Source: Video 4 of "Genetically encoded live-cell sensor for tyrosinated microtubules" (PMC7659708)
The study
The authors made a small protein binder (A1aY1) that recognises the tyrosinated C-terminal tail of alpha-tubulin, fused it to fluorescent proteins, and tested it as a marker for microtubules in living cells, including cells treated with microtubule-targeting drugs.

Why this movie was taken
It is one of a set comparing untreated cells with cells given nocodazole, colchicine or vincristine. A U2OS cell stably expressing TagRFP-T_A1aY1 (the red sensor, which labels tyrosinated microtubules) is treated with 10 µM nocodazole (printed as 0.010 mM) and filmed live by TIRF microscopy at 37°C with 5% CO2. The signal is shown in what appears to be inverted grey, so darker means more signal. Left: the cell, with a yellow box; right: apparently the boxed region enlarged. The printed clock (minutes:seconds) runs from 00:00 to 50:05; the methods give frame intervals of 1–3 s for these drug movies, but the interval for this file is not certain. Exactly when the drug was added relative to 00:00 is not stated. Scale bar 5 µm according to the caption.

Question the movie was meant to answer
What, if anything, happens to individual sensor-labelled microtubules over time in the presence of nocodazole, and how?

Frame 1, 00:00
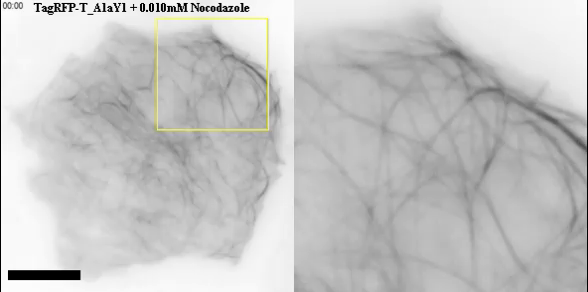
This U2OS cell still has an extensive microtubule array at the first time point, so whatever nocodazole has done by now, it has not dismantled the network. Microtubules are hollow polymers of alpha/beta-tubulin that carry cargo and help organise the cell. Their plus ends normally alternate between growth and shrinkage, drawing on a pool of soluble dimers. New tubulin carries a C-terminal tyrosine on its alpha subunit, and polymer that persists can lose it to detyrosinating enzymes, so A1aY1 mainly reports the younger, usually more dynamic microtubules; detyrosinated ones could go unseen.

In the enlarged region, long filaments cross one another, and several bend to run along the cell margin, where the strongest label probably marks several microtubules lying side by side. The array is denser and harder to resolve toward the cell middle. The haze between filaments is probably unbound sensor, perhaps with some bound to free tubulin, plus out-of-focus polymer.

Nocodazole binds beta-tubulin and hinders dimers from adding to the lattice, so at 10 µM shrinkage should outpace regrowth. The test is whether individual microtubules shorten from their ends, break or persist. One frame cannot show dynamics, and the drug may already be acting.

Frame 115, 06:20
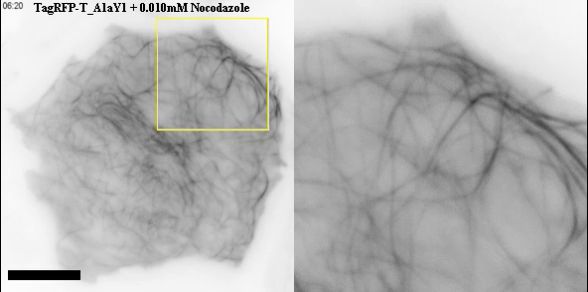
The microtubule array is remodelling rather than collapsing: more than six minutes in, the cell still holds a dense tyrosinated network, including the curved bundles at its margin, and the traceable filament in the enlarged region has not declined. Within it, single paths have changed. Several long, straight filaments deeper in the region have faded, one losing its far part first between about 01:45 and 04:30. The pair that diverged below the marginal arch comes apart from the strong strand it met: its legs are still traceable, lower and fainter, while the strong strand now continues into a filament that curves inward.

Buckling under motor or actin-driven forces could explain the curvature and the separation, and end-on depolymerisation could explain the lost stretches. Sliding or moving out of the thin TIRF layer is also possible. The central filaments and the haze both look stronger, which could reflect focus or display scaling and is not proof of new polymer or released sensor.

Nocodazole often clears most dynamic microtubules within minutes to tens of minutes in other cells, so this persistence suggests that the drug is still taking effect or that many of these polymers resist it.

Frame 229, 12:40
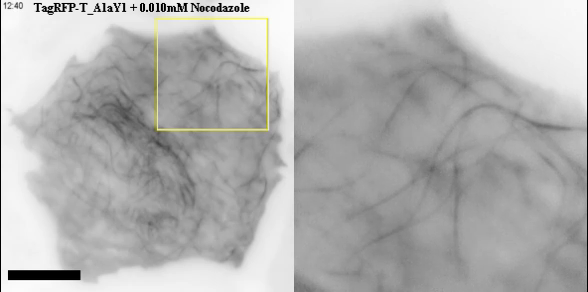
Tyrosinated microtubules are now disappearing faster than the cell replaces them, mainly at the periphery. The enlarged region stays crowded until about 09:15; roughly half of its traceable filament goes over the next two to three minutes, leaving a sparser set of long, curved ones. The marginal bundle drifts inward and thins to a few strands rather than vanishing at once, as expected if its microtubules depolymerise individually. The inner limb of the arch loses its attachment first: its upper end withdraws from the arch between about 10:26 and 10:46, a pace of several micrometres a minute that fits a catastrophe at an exposed or broken end. Its strong lower part then thins abruptly, but a kinked strand along the same path lasts past 12:00, so several microtubules probably ran together there and were lost separately.

The earlier persistence was therefore largely a delay for this peripheral array. Nocodazole probably blocks regrowth after each shrinkage, so loss accumulates. The dense central array survives, perhaps because its microtubules are more stable or because shrinkage from outward-facing plus ends clears the edge first. Since A1aY1 still labels them, survival here does not require complete detyrosination.

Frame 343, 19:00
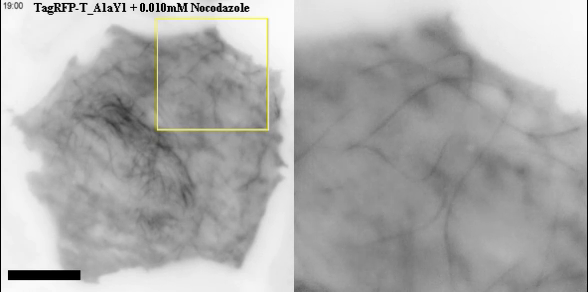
Peripheral microtubules are still being lost one by one, while the survivors keep bending and shifting. The long arch near the margin keeps its continuity until 15:47, though it thins, becomes rounder and then kinks. Its upper limb then pales within seconds, between about 15:53 and 16:06, but a faint strand still spans the gap until about 16:30; by 16:55 that span is missing too, leaving the outer strand at the margin and a crossing filament. Loss in two steps suggests that the arch held more than one microtubule and that they depolymerised at different moments. Microtubules in other cells can shrink by about ten micrometres a minute, so end-on loss could clear such a span in this time. Breakage at the kink or movement out of the TIRF layer also fits, since I see no clear retreating end.

The kinking and the tightly hooked filament near the cell corner suggest that motors or actin flow still push on the remaining polymers. A thin, straight filament inward from the margin becomes traceable over a longer stretch by about 17:13, as a bent filament deeper in straightens into line with it; the two may be one microtubule, and with drug present I would not call this growth. The central array stays dense and sensor-labelled, strengthening the case that it resists nocodazole better than the periphery.

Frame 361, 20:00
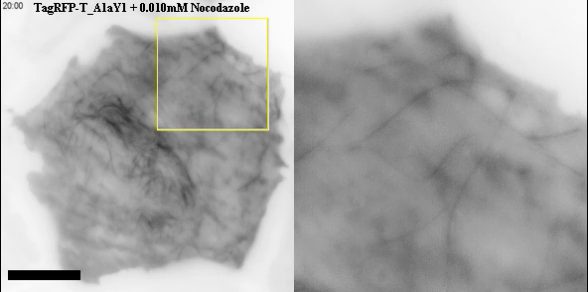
The surviving peripheral microtubules mostly hold over this minute, and I see no convincing loss. The hooked filament at the cell corner, the long filament running inward beneath it and the outer marginal strand keep their paths, and the central array stays dense. The thin straight filament fades at 19:20, returns along its length at 19:40 and fades again by 20:00 as the whole region softens. That is a focus change rather than disassembly and regrowth, so the longer visible stretch noted at 18:00 may have had the same cause. The short curved filament deeper in the region is also clear at 19:40 and faint at 20:00, so its loss is unproven.

A microtubule shrinking at the speeds known from other cells would lose several micrometres in a minute. The survivors are therefore probably not shrinking continuously; they may be paused, or their ends may be protected, with loss coming in separate, abrupt episodes.

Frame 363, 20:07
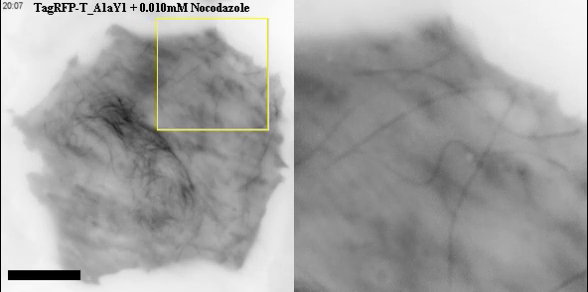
The surviving peripheral microtubules have been rearranged in a single step that probably took longer than the seven seconds on the clock. Shapes throughout the enlarged region change between 20:00 and 20:07 about as much as they did over the previous three minutes, and the signal jumps inside and outside the cell as sharpness returns. Nothing else in the movie changes this abruptly, so filming was probably paused and refocused, and the drug exposure from here on may exceed the printed time.

Across this gap some microtubules persist and others do not. The thin straight filament inward from the margin is traceable again and meets a curved one deeper in the region, which supports the view that its fading at 20:00 was optical. The long filament running inward now lies in a smoother arch. The tight hook at the cell corner is gone, replaced by more open filaments that cross or diverge there, and a shallow curve deeper in has become an open loop. A long curved filament still deeper in the region can no longer be traced at all, so polymer was probably lost as well as bent.

Motors or actin flow probably reshaped the survivors, but no speed can be read from this step. Nor can I say whether the filament newly visible near the corner moved into the TIRF layer, was reshaped from the hook or grew, though net growth would be unexpected in nocodazole.

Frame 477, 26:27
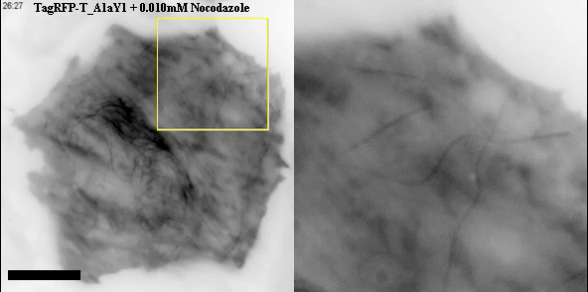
At least one surviving microtubule now shortens from its end, rather than vanishing between frames. The long filament running inward still reaches close to the margin at 24:20; its outer end lies farther inward at 25:20 and farther again at 26:27, leaving a short segment. Its inner stretch has faded too. The caption's 5 µm bar would make these filaments thinner than light can resolve, so the bar is more likely about 10 µm; on that scale the outer end recedes at roughly 2 µm a minute, still well below typical catastrophic shrinkage. My idea of loss only in abrupt episodes therefore needs softening. Nocodazole may be permitting slow net dimer loss, or pauses between short collapses; gradual tilting out of the TIRF layer could look similar.

Other polymers are mainly reshaped. The curved filament deeper in opens from a loop into a shallow S, and the straight one, steady until 25:20, is bent by 26:27, so forces still act on them. The central array persists and looks steadily denser, possibly through bundling or freed sensor binding the survivors. The haze over the cell interior darkens more than the thin margin does, so uniform display scaling cannot be the whole cause.

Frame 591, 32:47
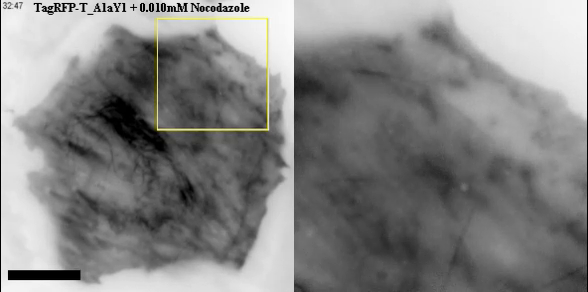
Surviving peripheral microtubules are now shortening gradually from their ends, which strengthens the case for slow net dimer loss. The straight filament bent at 26:27 springs straight by 27:35, as if a compressive force had been released. Its outer end then retreats inward through almost every later view, averaging about 1 µm a minute if the bar is 10 µm, faster at some moments than others, and leaving only an inner stretch at 32:47. The shallow-S filament flattens and loses length at its outer end until 31:47, then can barely be traced. The filament near the margin gives the clearest end: it holds until about 27:10, draws back for a minute, pauses until about 29:30, then draws back again; a thin inner stretch is traceable past 31:15 and is lost around 32:00 to 32:30.

This alternation suggests short episodes of loss separated by pauses. Nocodazole probably denies these ends dimers to regrow with, while lattice stability keeps loss slow. Lengthwise sliding remains possible for the straight filament, whose inner end lies outside the enlarged region, and tilting out of the TIRF layer could mimic fading.

The central array still looks dense, with separate labelled filaments visible at its edges, so resistance differs strongly within this cell. Part of it is now too dark to resolve single polymers. The interior haze again darkens much more than the thin margin, so the display alone does not explain it; freed sensor or cytoplasm settling closer to the coverslip could.

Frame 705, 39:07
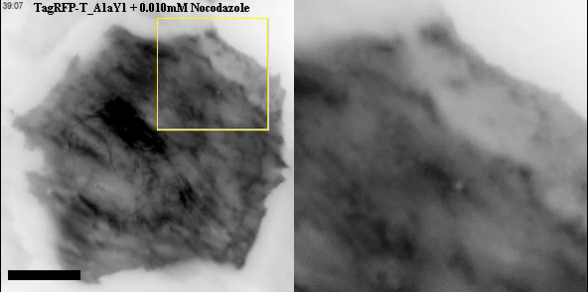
Nocodazole has now cleared almost every resolvable sensor-labelled microtubule from the enlarged peripheral region. The remnant of the straight filament withdraws further inward by 33:47 and is gone from the region by about 34:55, completing its gradual retreat, though sliding still cannot be excluded. The last long curved filament is traceable around its bend at 33:47 and 36:00, keeps mainly its inner stretch at 37:00 and 38:00, and is barely detectable at 39:07. Loss of the outer part first fits end-on shortening, but the final fading coincides with softer focus.

Diffuse sensor remains in the cytoplasm, so disappearance of filaments does not mean loss of the sensor itself. A pale zone inside the margin widens and gains a sharper inner border while the cell outline barely moves. The thicker cytoplasm may be withdrawing, leaving a thin lamella; in other cells, microtubule loss releases GEF-H1 and raises RhoA-driven contractility (PMC7399486), but this movie cannot test that.

The central array is now a mass so dark that much of it holds no readable detail, so I cannot tell polymer from concentrated free sensor inside it. Short curved filaments at its edges can still be traced, which is the better evidence that some labelled microtubules survive near the cell middle.

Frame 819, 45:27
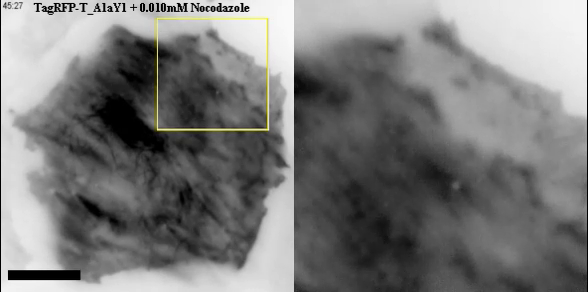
The boxed periphery has reached a near-steady state with its microtubules gone: no sensor-labelled filament can be traced there and none regrows, so nocodazole is still keeping assembly below detectable levels. The cell and the strands around the central array are sharper from 40:15 to 42:15, yet the last curved filament does not return, making true loss more likely than the softer focus I allowed for at 39:07. The dark patches left in the cytoplasm hold their places without resolving into filaments; they are probably unbound sensor, or sensor on free tubulin, in cytoplasm lying closer to the coverslip.

Short curved strands still lie around the central mass, so some polymers near the cell middle keep their tyrosinated label after at least 45 minutes. The mass itself is too dark to show filaments, and protection by bundling or associated proteins is only a guess.

The pale marginal zone barely widens now, so any cytoplasmic withdrawal has slowed. The small notch in the nearby cell edge at 44:27 is not a new retraction: this stretch of edge has pushed out and drawn back by a few tenths of a micrometre several times, and it has returned to about where it stood near 20:00. The edge therefore still protrudes and retracts locally without these microtubules, while the rest of the outline holds.

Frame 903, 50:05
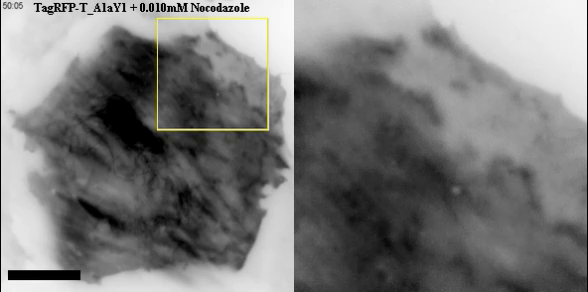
The boxed periphery still shows no traceable sensor-labelled microtubule at 50:05, so nocodazole continues to suppress detectable regrowth there. Short curved strands still lie around the dark central mass, so some tyrosinated microtubules near the cell middle have lasted the whole recording; how much polymer the mass itself contains cannot be read. In fixed U2OS cells, an hour in the same dose also left a minority of microtubules, and those were acetylated (PMC9998657), so these survivors may belong to a stable class that keeps some tyrosine.

What changes now is the cell body. The pale marginal zone extends inward as a wedge between two darker cytoplasmic patches from about 48:35, and its inner border becomes more scalloped, so the withdrawal I called slowed at 45:27 is continuing locally. On the cell's side edge beyond the box, a small indentation is visible by 48:35 and deepens by 50:05, while most of the outline holds. Contractility pulling between remaining adhesions probably explains both, but thinning or lifting from the coverslip could also produce the pale wedge.

Across the movie, peripheral microtubules were lost individually after a delay, some by gradual end shortening, while a few nearer the middle outlasted them.

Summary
Microtubules persist when tubulin addition balances loss, and nocodazole tips that balance by binding soluble tubulin. This U2OS cell began with an extensive sensor-labelled network. It stayed crowded until about 09:15, then lost roughly half of its traceable filament in the boxed periphery by about 11:40, and about two-thirds by 20:00. The remaining microtubules bent, kinked and shifted, probably under motor or actin forces, while a long marginal arch disappeared in steps between 15:47 and 16:55. The cell changes abruptly between 20:00 and 20:07, more than anywhere else in the movie, so filming was probably paused there and later times may understate drug exposure. From 24:20 to 34:55, a few survivors shortened gradually from their ends. By 39:07 almost none could be traced in the box, and none visibly regrew by 50:05.

Nearer the cell middle, labelled filaments were clear at 19:00 and 20:07. Short strands remained to the end, but the densest area had become a solid dark mass in which polymer cannot be told from free sensor. Diffuse signal rose about three- to fourfold in parts of the cell interior but far less in the thin margin, so uniform display scaling does not explain it; released sensor or cytoplasm closer to the coverslip may. A pale zone widened inside the margin, suggesting cytoplasmic withdrawal.

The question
The movie answers partly. It clearly shows that individual sensor-labelled microtubules disappear from the boxed periphery during nocodazole treatment, at different times: compare 00:00, 19:00 and 39:07. Sharper views from 40:15 to 42:15 still lack filaments, which argues against focus loss alone.

How they disappear varies. The inner limb of the arch lost its upper part in about 20 seconds near 10:30, as fast as a catastrophe. Later survivors retreated far more slowly, at about 1–2 µm per minute if the bar is 10 µm; the caption's 5 µm would make the filaments thinner than light can resolve. One marginal filament retreated in steps with a pause of more than a minute. Breakage, sliding or movement out of the TIRF layer remain possible in several cases. Drug timing is unknown. The untreated cell of the same set kept its network for its ten minutes, but this cell was also crowded for its first nine, so that control is too short to prove that nocodazole caused the loss; the colchicine-treated cell, which also lost its filaments over 25 minutes, supports a drug effect.

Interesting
First, filaments nearer the cell middle outlast peripheral ones while still labelled for tyrosinated tubulin. Local bundling or associated proteins might protect them, or the sensor itself might stabilise polymer. In fixed U2OS cells, the microtubules that survive this dose are acetylated (PMC9998657). I am fairly sure of the regional difference until about 20 minutes, less so later. Fixing cells at several times, staining for total, tyrosinated, detyrosinated and acetylated tubulin, and comparing sensor levels would test this.

Second, some survivors shorten far more slowly than typical catastrophic shrinkage. The stepwise retreat near the margin favours short losses separated by pauses over a steady trickle of dimers. Confidence is moderate, because it rests on one clear end and sliding or tilting could mimic it. Faster imaging with plus- and minus-end markers and fiducial marks on the lattice would distinguish them.

Third, the pale marginal zone widens while most of the cell outline holds and one stretch of edge keeps protruding and retracting. Released GEF-H1 might activate RhoA and contractility, but this is speculative; thinning or lifting is also possible. Membrane and adhesion markers, a RhoA sensor and ROCK inhibition would help.

